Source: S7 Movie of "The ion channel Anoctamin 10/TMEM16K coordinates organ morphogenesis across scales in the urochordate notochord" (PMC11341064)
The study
The authors use tissue-specific genome editing, drugs and quantitative live imaging in embryos of the sea squirt Ciona intestinalis to ask whether Anoctamin 10 (Ano10) has a role in shaping the notochord, a midline organ of 40 cells that becomes a tube.

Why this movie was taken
It is the vehicle control (DMSO only) for embryos treated with blockers of calcium-activated chloride channels, which were applied just before the expected onset of lumen initiation. It is a confocal time lapse covering the period of tubulogenesis. Green is hCD4-GFP, driven in the notochord by the Brachyury promoter and marking the plasma membrane. Magenta is Caveolin 1-mCherry, used as a marker of the apical/luminal region of notochord cells. Single panel; the printed clock runs from 00:00:00 to 10:00:00, apparently h:min:s, over 21 frames (about 30 min apart if evenly spaced). No scale bar is visible in the first and last frames.

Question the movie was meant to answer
In a vehicle-treated embryo, how do the shape and arrangement of the notochord cells and the distribution of the two markers change over this period?

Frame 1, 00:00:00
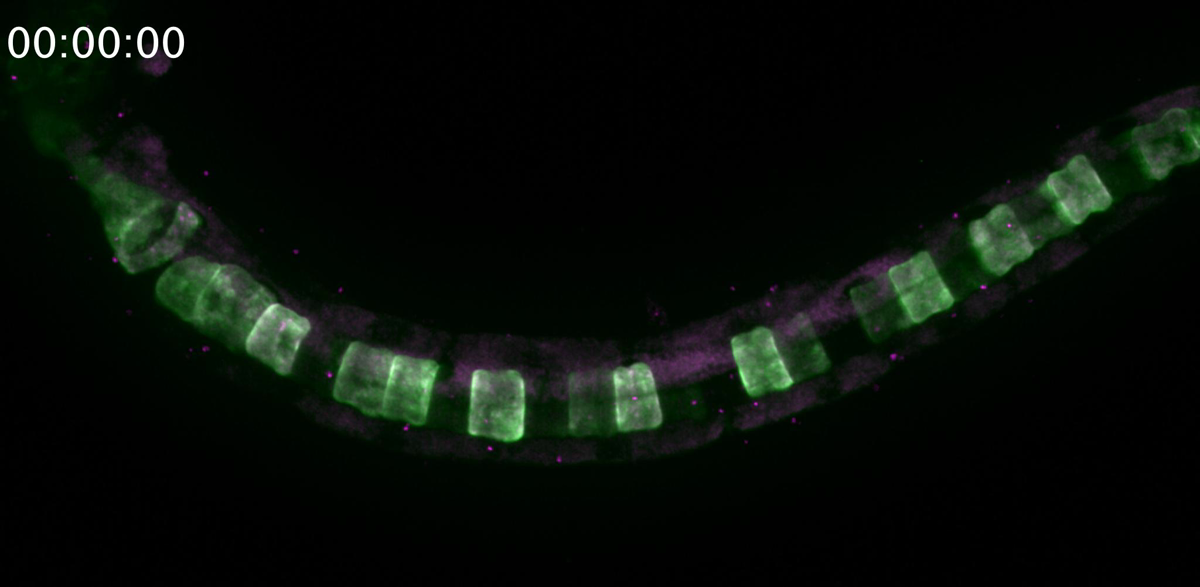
The Ciona notochord is a rod of 40 cells running along the tail, and here it is still a single file of solid, drum-shaped cells that has not visibly begun to hollow. Blocks of CD4-GFP-labelled cells alternate with dark stretches, most likely because electroporated transgenes are inherited mosaically, so the gaps probably hold unlabelled notochord cells rather than empty space.

From other work, intercalation stacks the cells, which then elongate along the axis. Each inner cell makes an apical domain at the centre of both its anterior and posterior faces, and fluid and membrane delivered there open a lumen pocket between neighbours. The pockets grow, the cells flatten and crawl, and the pockets merge into one tube. Ion transport is thought to draw in the fluid, hence the interest in chloride channels and Ano10. This DMSO embryo gives the baseline.

Where labelled neighbours touch, they share a nearly straight, closed boundary, with no lens-shaped pocket. Caveolin 1-mCherry is diffuse or in scattered puncta, not gathered at the centres of these faces, so apical domains are not yet evident. Its haze beside the notochord may be background or off-target expression. Toward the head, the cells are rounder and tapered; a dark cleft there could be an unlabelled cell or a fold, so I would not call it a lumen.

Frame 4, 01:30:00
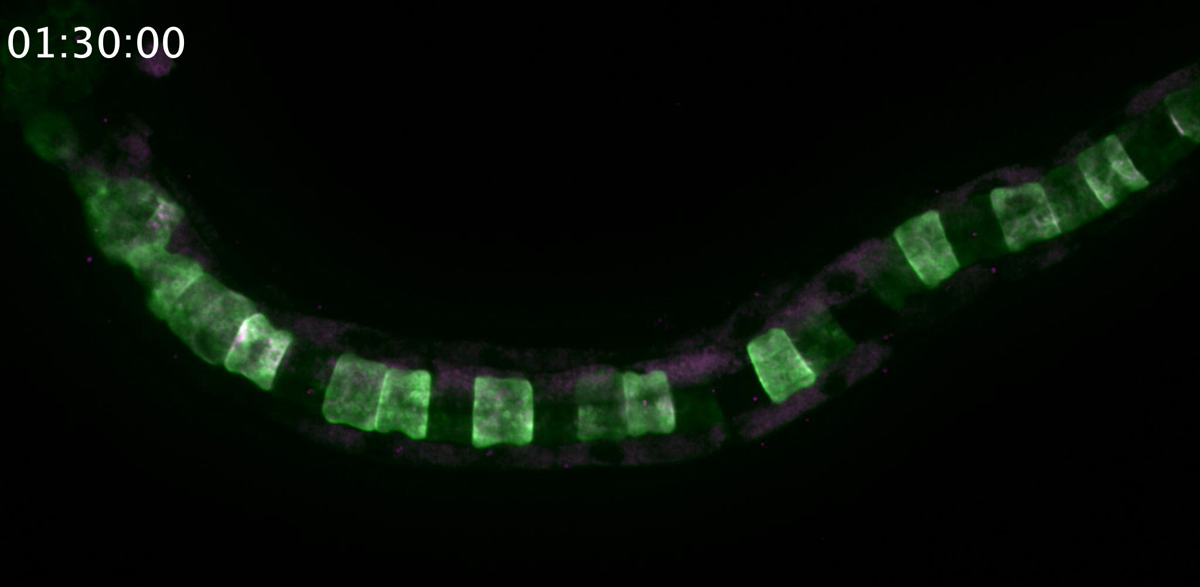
The notochord is still essentially a solid rod, but its cells are lengthening along the tail axis, the step that precedes hollowing. Well-outlined mid-tail cells are slightly longer from head to tail at almost unchanged width, and labelled cells from the mid-tail to the posterior tail are about 7% farther apart than at the start. Summed over 40 cells, small gains like these would extend the tail, although bending also contributes to the shift. From other work, actomyosin contraction around each cell's equator drives this elongation (PMC3913557); neither marker reports it here.

Labelled neighbours in the trunk-side and middle tail still meet at straight, closed faces. Toward the tail tip, some end faces now have a curved, brighter line inside them where CD4-GFP and Caveolin 1-mCherry overlap. At least one such arc closes off a small lens against a flat tailward face, so a first pocket may be forming there; a tilted face seen obliquely is still possible.

Near the head, the dark cleft has gone and the cells sit close together, supporting the view that it was not a lumen.

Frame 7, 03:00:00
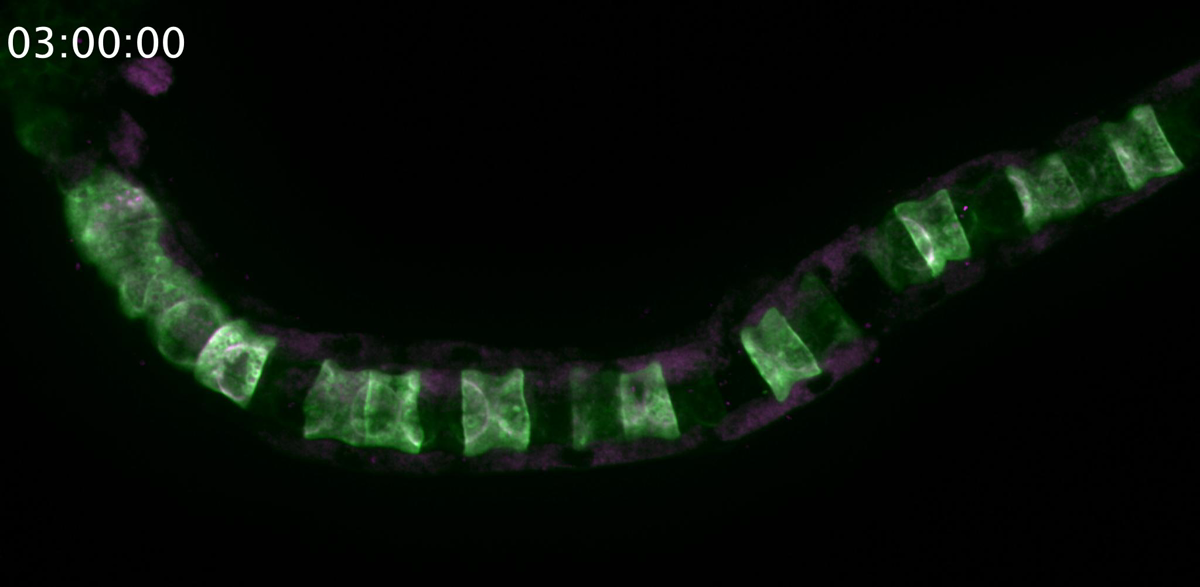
The notochord has begun to hollow. Lumen pockets are opening between neighbouring cells along much of the tail, while elongation continues only modestly, with labelled cells spreading about 4% farther apart since 01:30. In the mid-tail labelled pair, CD4-GFP traces a rounded pocket spanning the shared boundary; the line still crossing it is probably the ring of contact around the pocket. The next labelled cell is indented from both ends, so its two apical membranes bow toward each other, as expected if each inner cell has two apical domains. These arcs are visible in that cell by 02:00 and along much of the tail by 02:30. Fluid secretion is the likely driver, but these markers do not show ion or water flow.

Caveolin 1-mCherry marks the new curved membranes: where that cell's two arcs nearly meet at 02:30, its ratio to CD4-GFP is about 1.6 times that in the rest of the cell, and by 03:00 it is strongest in one posterior cell. Apical membrane is probably being assembled there, so the curved tail-tip faces noted earlier were more likely early apical remodelling than tilt.

Near the head, the brightest cell surrounds a dark pocket at its posterior end, but its neighbour's round outline could be a lumen or simply a rounded cell. The pockets remain separate.

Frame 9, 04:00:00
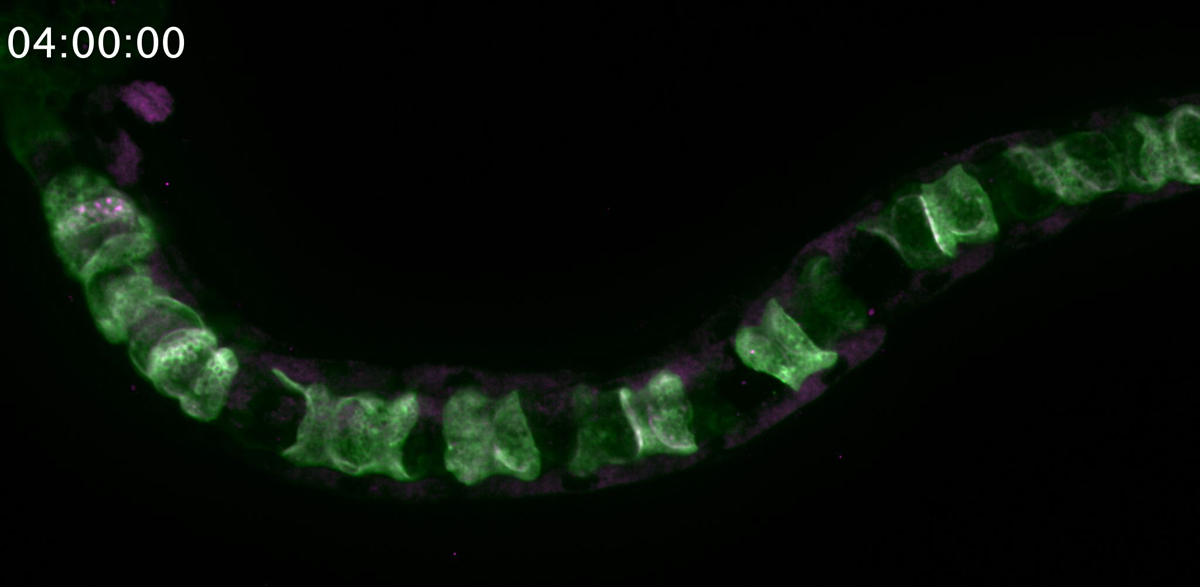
The notochord cells are moving from pocket opening to pocket growth, and are starting to change from drums into spreading, crawling cells. In the mid-tail pair, the straight line crossing the rounded pocket is lost and the CD4-GFP outline now fills much of the rod's width, consistent with the lumen widening and the contact being pushed outward. Nearer the tail tip, rounded outlines between cells are also clearer.

Mostly between 03:30 and 04:00, the mid-tail pair's anterior cell sends a thin process headward along the notochord's edge, over its unlabelled neighbour. Other cells have splayed corners. In other work, actin-based protrusions of this kind precede cell flattening and lumen joining (PMC7661463); here the pockets still look separate.

Caveolin 1-mCherry is now clearly polarised in some cells. It outlines the mid-tail pocket at 03:30, and on the curved headward face of a bright posterior cell, beside a rounded pocket outline, its ratio to CD4-GFP is roughly twice that in the rest of the cell. This fits apical, lumen-facing membrane; in other cells it remains patchy.

Near the head, the brightest cell fills with CD4-GFP-ringed vesicles or vacuoles, possibly membrane cargo for the lumen. Because its dark zone lies between vesicle clusters, I am less sure that the zone was a lumen.

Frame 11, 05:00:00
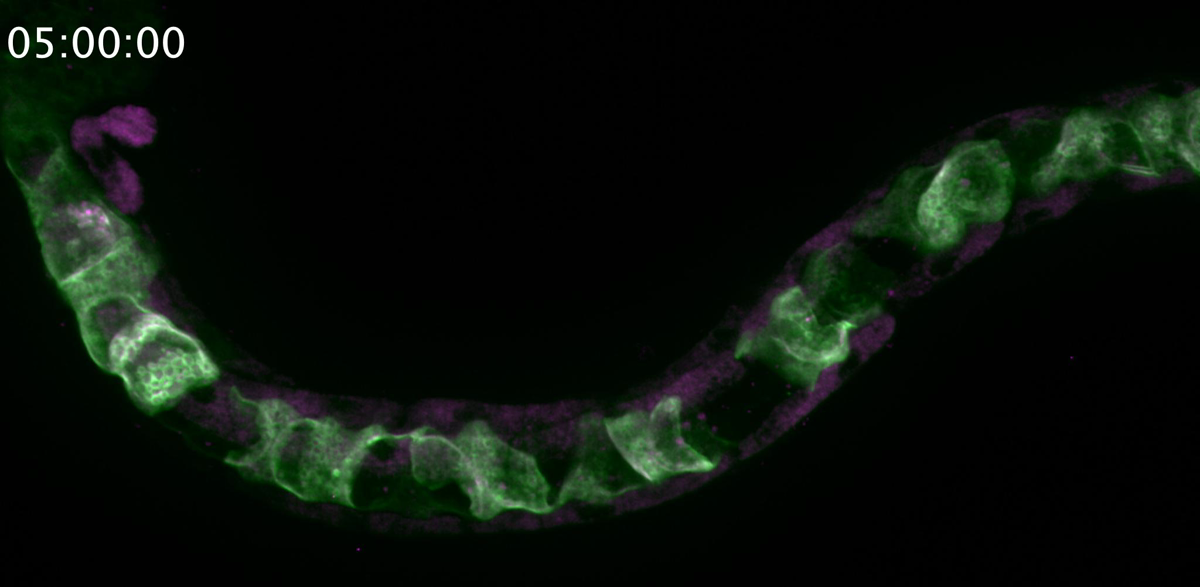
The notochord cells are now reshaping strongly, spreading along the rod's edges as lumen pockets press into their ends. The mid-tail pair still encloses a rounded, CD4-GFP-outlined pocket. By 05:00 a thin strand along one edge links this pair to the next labelled cell across a dark gap, probably one cell's protrusion passing over an unlabelled neighbour or lumen. The earlier headward process has not simply lengthened: it curves around a cupped end face at 04:30, then is shorter at 05:00, with a second process at the opposite corner. That suggests exploratory extension and retraction rather than steady crawling.

Nearer the tail tip, a straight bright boundary becomes a curved band around a rounded space, and another cell turns C-shaped, consistent with pockets pushing into cells, though tilt could contribute. No joined lumen is evident.

Caveolin 1-mCherry gains a new pattern. At the tail-side end of the mid-tail stretch, bright puncta appear at 04:30 inside a rounded compartment in a labelled cell's tailward half, and by 05:00 puncta sit at its mouth and just beyond. They may be apical or shed membrane in a pocket, or endocytic vesicles; they form no continuous lining.

Near the head, the brightest cell's vesicles rearrange, filling its rounded profile at 04:30 and then clustering posteriorly. Its dark zone shifts too, so it remains ambiguous.

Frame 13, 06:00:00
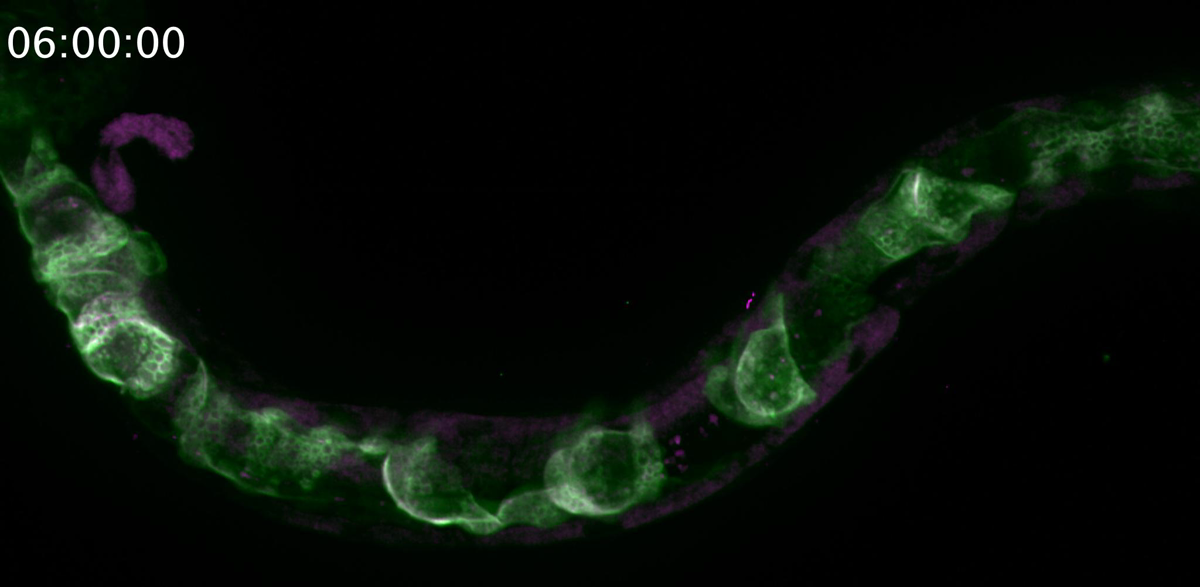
The notochord cells have gone further from drums to cups and thin edge-hugging sheets, as expected when enlarging lumens press into cells that are also crawling. The mid-tail pair loses its rounded pocket outline: still bounded by a curved membrane at 05:30, by 06:00 its two cells lie as a vesicle-packed band along one edge, with a thin labelled line along the opposite edge and a faint space between. That suggests flattening around a widening, perhaps joining, lumen.

Tailward of the pair, the next labelled cell stretches obliquely at 05:30. By 06:00 it is a crescent against one end of a dark space, with a flattened arm along one edge reaching the following cell. That cell goes from notched to bowl-shaped to a ring around a rounded hollow, probably a lumen pocket. In other work, neighbouring cells flatten in opposite directions along the sheath as pockets connect (PMC7661463). Toward the tail tip, the previously C-shaped cell becomes angular with a pointed process.

CD4-GFP-ringed vesicles now appear in several cells, suggesting widespread membrane trafficking, though stress vacuolation is possible. The Caveolin 1-mCherry puncta, still partly inside the bowl-shaped cell at 05:30, gather in the dark space beside it by 06:00, without lining a lumen.

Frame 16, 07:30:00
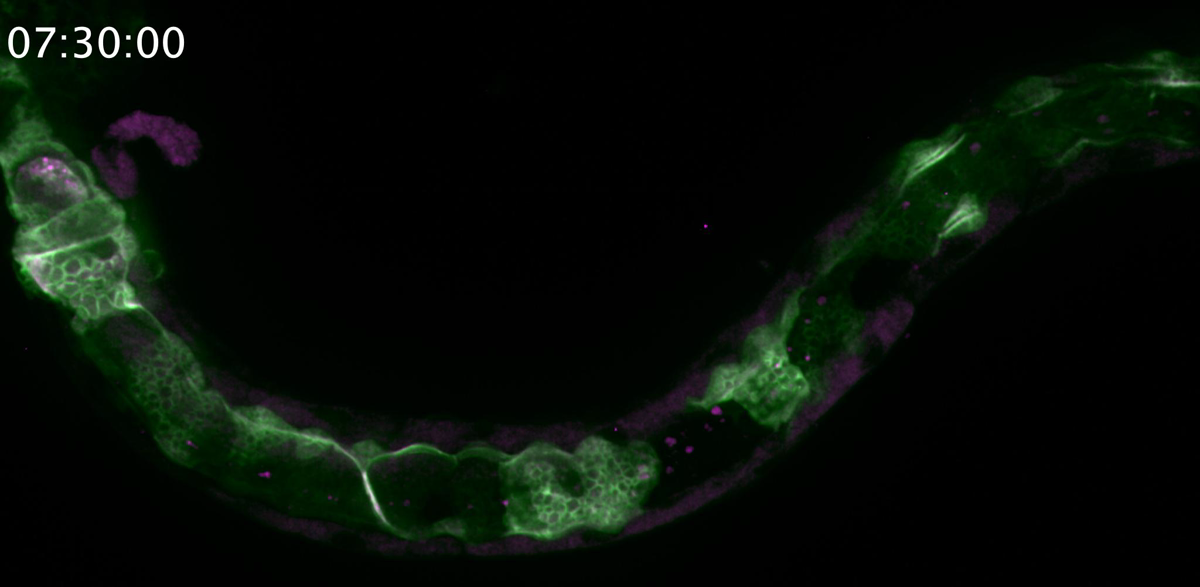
The notochord is shifting from separate pockets toward a tube. In the posterior tail, the angular cell flattens by 06:30 into a band along one edge, with a thin labelled line along the opposite edge and a dim space between; it then thins further, and by 07:30 CD4-GFP-bright patches flank the space. This fits cells lying around a shared lumen, although one view of unknown depth does not prove continuity.

Mid-tail, a dim space now runs unpartitioned alongside both cells of the former pair, so pockets there have probably joined. It ends at the crescent cell, which thins to an oblique membrane that becomes steeper and still crosses the rod at 07:30. Tailward of it, a second dark space spans most of the rod, edged by a thin scalloped layer. The former ring cell loses its hollow and fills with closely packed vesicles, so that hollow may not have been a stable pocket.

Near the head, cells stay drum-like as the brightest cell's vesicles become large and polygonal, through trafficking, vacuolation or stress. Caveolin 1-mCherry concentrates along the headward side of a rounded compartment, possibly apical membrane. Elsewhere it is punctate, and several puncta lie over the dim central spaces, as luminal material or in cells above or below them.

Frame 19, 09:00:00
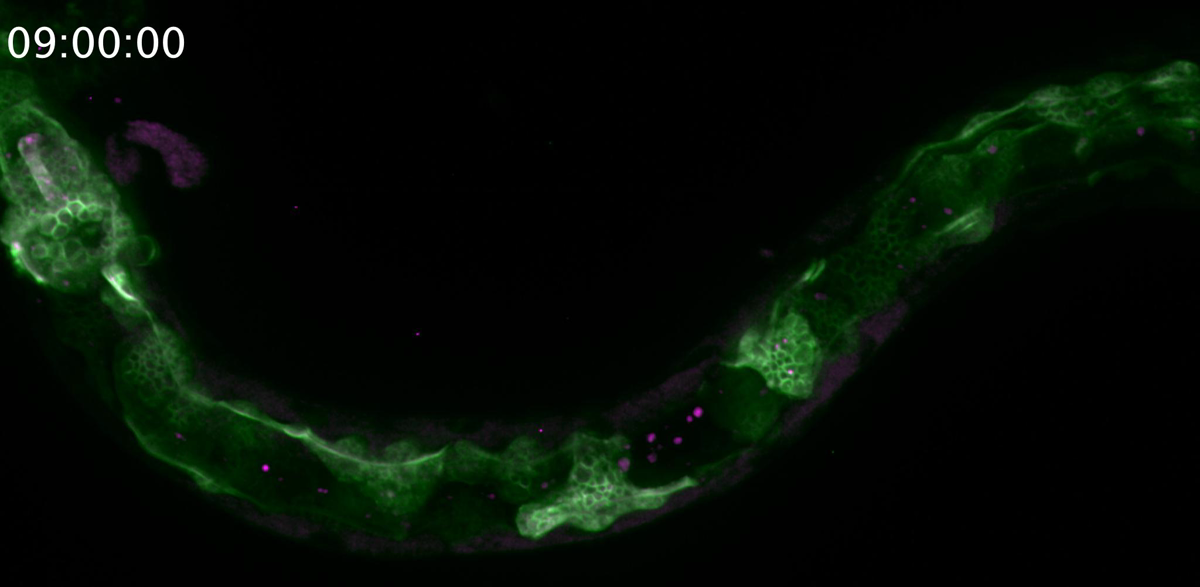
The mid-tail lumens are now probably joining as their cells become wall. By 08:00 the oblique membrane crossing the rod is gone, leaving a bright CD4-GFP-labelled sheet along one edge and a dim space running past its former position. In other work, cell crawling clears such partitions, though a single view cannot prove continuity. The sheet does not stay thin: by 09:00 it flares into a vesicle-bearing, triangular lobe reaching across much of the rod, perhaps a wall cell spreading above or below the lumen.

The next, vesicle-packed cell spans the rod until 08:00, then drops toward the opposite edge. By 09:00 it has a flattened base with arms both ways and an upright, vesicle-filled lobe, as if caught midway in flattening.

Tailward, a rounded, faintly CD4-GFP-positive compartment grows against the concave face of another vesicle-packed cell. A faint vesicle network in its tailward part favours thin labelled cell material over fluid alone, so it could be a pocket seen through its wall or a dimly labelled cell. The neighbouring dark space keeps much the same cluster of Caveolin 1-mCherry puncta and may be lumen between unlabelled cells or an unlabelled cell itself.

Near the head, the Caveolin 1-mCherry-marked compartment narrows into an axial slot and the straight boundary behind it is lost, possibly delayed apical remodelling.

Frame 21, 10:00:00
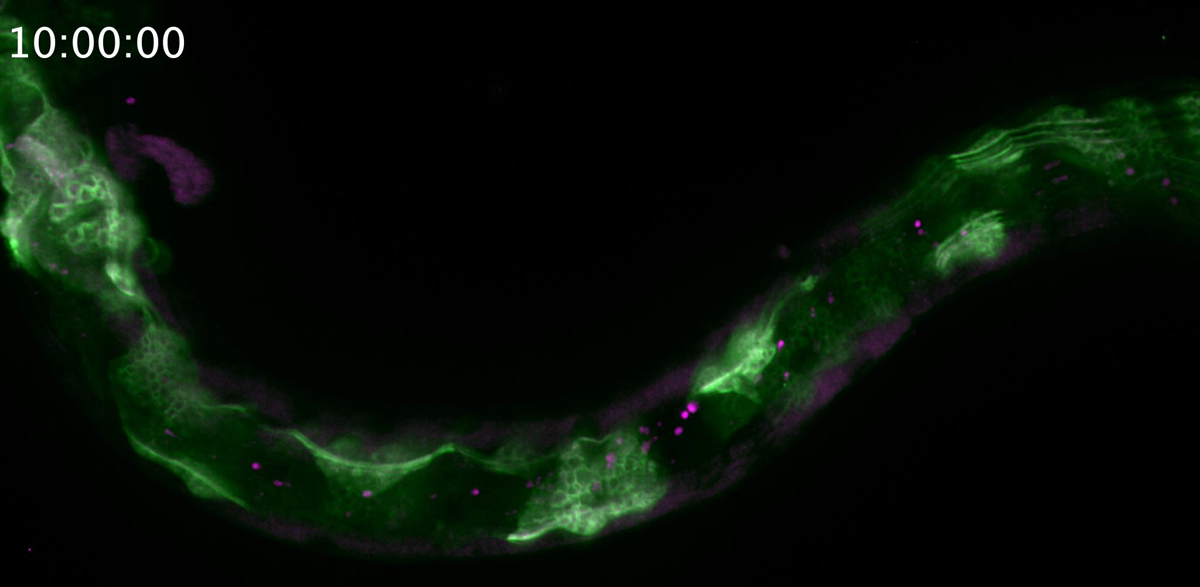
The posterior notochord continues to open into a tube, but not every cell has flattened by the end. The vesicle-packed cell bordering the rounded compartment spans much of the rod at 09:00, narrows at 09:30, and by 10:00 is a wedge along one edge with a process trailing tailward. That fits crawling out of the lumen's path. The compartment shrinks to a small, faintly labelled wedge, and its vesicle network is clear at 09:30, which makes labelled cell material more likely than a simple fluid pocket; I cannot say that a pocket merged here.

Tailward, fine parallel CD4-GFP ridges run along flattened cells on both sides of a dim core, probably folded or overlapping membrane at their spreading margins.

The mid-tail lobed cell contradicts my "midway in flattening" reading: its tailward arm withdraws and it again covers most of the rod, either still a partition or a wall cell seen face-on. Headward of it, the triangular lobe persists, with dim spaces on both sides.

Near the head, cells remain thick and vesicle-filled, and the Caveolin 1-mCherry slot blurs. Elsewhere that marker is mostly bright puncta over the central spaces, so this control shows advanced but uneven tubulogenesis, without a marker-lined continuous lumen.

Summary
The Ciona notochord becomes a tube when its cells elongate, open lumen pockets between neighbours, then flatten and crawl until the pockets join. In other work, actomyosin drives elongation (PMC3913557), and anion transport is needed for the pockets to expand (PMC9698811); neither was measured here. At 00:00 the labelled cells were solid drums in single file, with gaps probably reflecting mosaic expression. They lengthened slightly, spacing labelled cells about 7% farther apart by 01:30 and 11% by 03:00. Curved, Caveolin-rich membranes appeared from about 01:30 near the tail tip and 02:00 mid-tail, and rounded pockets by 02:30–03:00. From 03:30 to 05:00, cells sent processes along the rod's edges, at least one of which shortened again, while their ends became cupped. By 06:00 many were crescents or thin sheets. From 06:30 posterior cells flanked a shared central space; by 07:30 an unpartitioned space ran beside the former mid-tail pair, and the membrane still crossing the rod had cleared by 08:00. By 10:00 much of the tail looked tubular, but a vesicle-packed mid-tail cell still covered most of the rod, and cells near the head remained thick.

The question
The movie answers the question partly. Cell shape is clearest: CD4-GFP shows drums (00:00), indented cells (03:00), cups and spreading cells (05:00), then edge-hugging sheets (07:30, 10:00). The single file of blocks gives way to cells lying along the sides of a central space, with CD4-GFP redistributing into thin wall membranes and vesicle-like networks. Lumen joining is likely but unproven, given mosaic labelling and a single view of unknown depth. Caveolin 1-mCherry is informative early: relative to CD4-GFP it is enriched on curved apical faces from 02:00, about 1.6-fold in a mid-tail drum at 02:30 and roughly twofold on one posterior face at 03:30–04:00. Later it is mainly bright puncta in pockets and over the central spaces, plus one compartment near the head that becomes a slot, and it never lines a continuous lumen. The study's other control also passes from drums to cups, sheets and vesicle-packed cells, whereas its NS3728-treated embryo stays mostly drum-shaped to 09:00. Single embryos cannot show normal variability or prove channel involvement.

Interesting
1. Several cells fill with CD4-GFP-ringed vesicles, large and polygonal by 07:30. They could supply or recycle membrane during reshaping, or reflect overexpression or imaging stress. The same polygons in the study's other control show that they are not peculiar to this embryo, but it carries the same constructs. I am sure of the pattern, not its cause. Dextran uptake, endosome and lysosome markers, and unimaged siblings with lower CD4-GFP doses would help separate these.

2. Fine parallel ridges run roughly lengthwise on flattened posterior cells, seen at 07:30 and clearer at 10:00. They may be folded membrane, overlapping cell margins or membrane over cytoskeletal bundles. I am confident they exist but uncertain of their nature; electron microscopy or high-resolution imaging with an actin marker could tell.

3. Flattening is uneven: the posterior tail is ahead by 07:30, while cells near the head stay thick. This could be a regional programme, tighter confinement, or local damage or expression level. Confidence is low from one embryo. Scoring flattening by cell position in many sparsely labelled embryos, with expression measured, would test it.

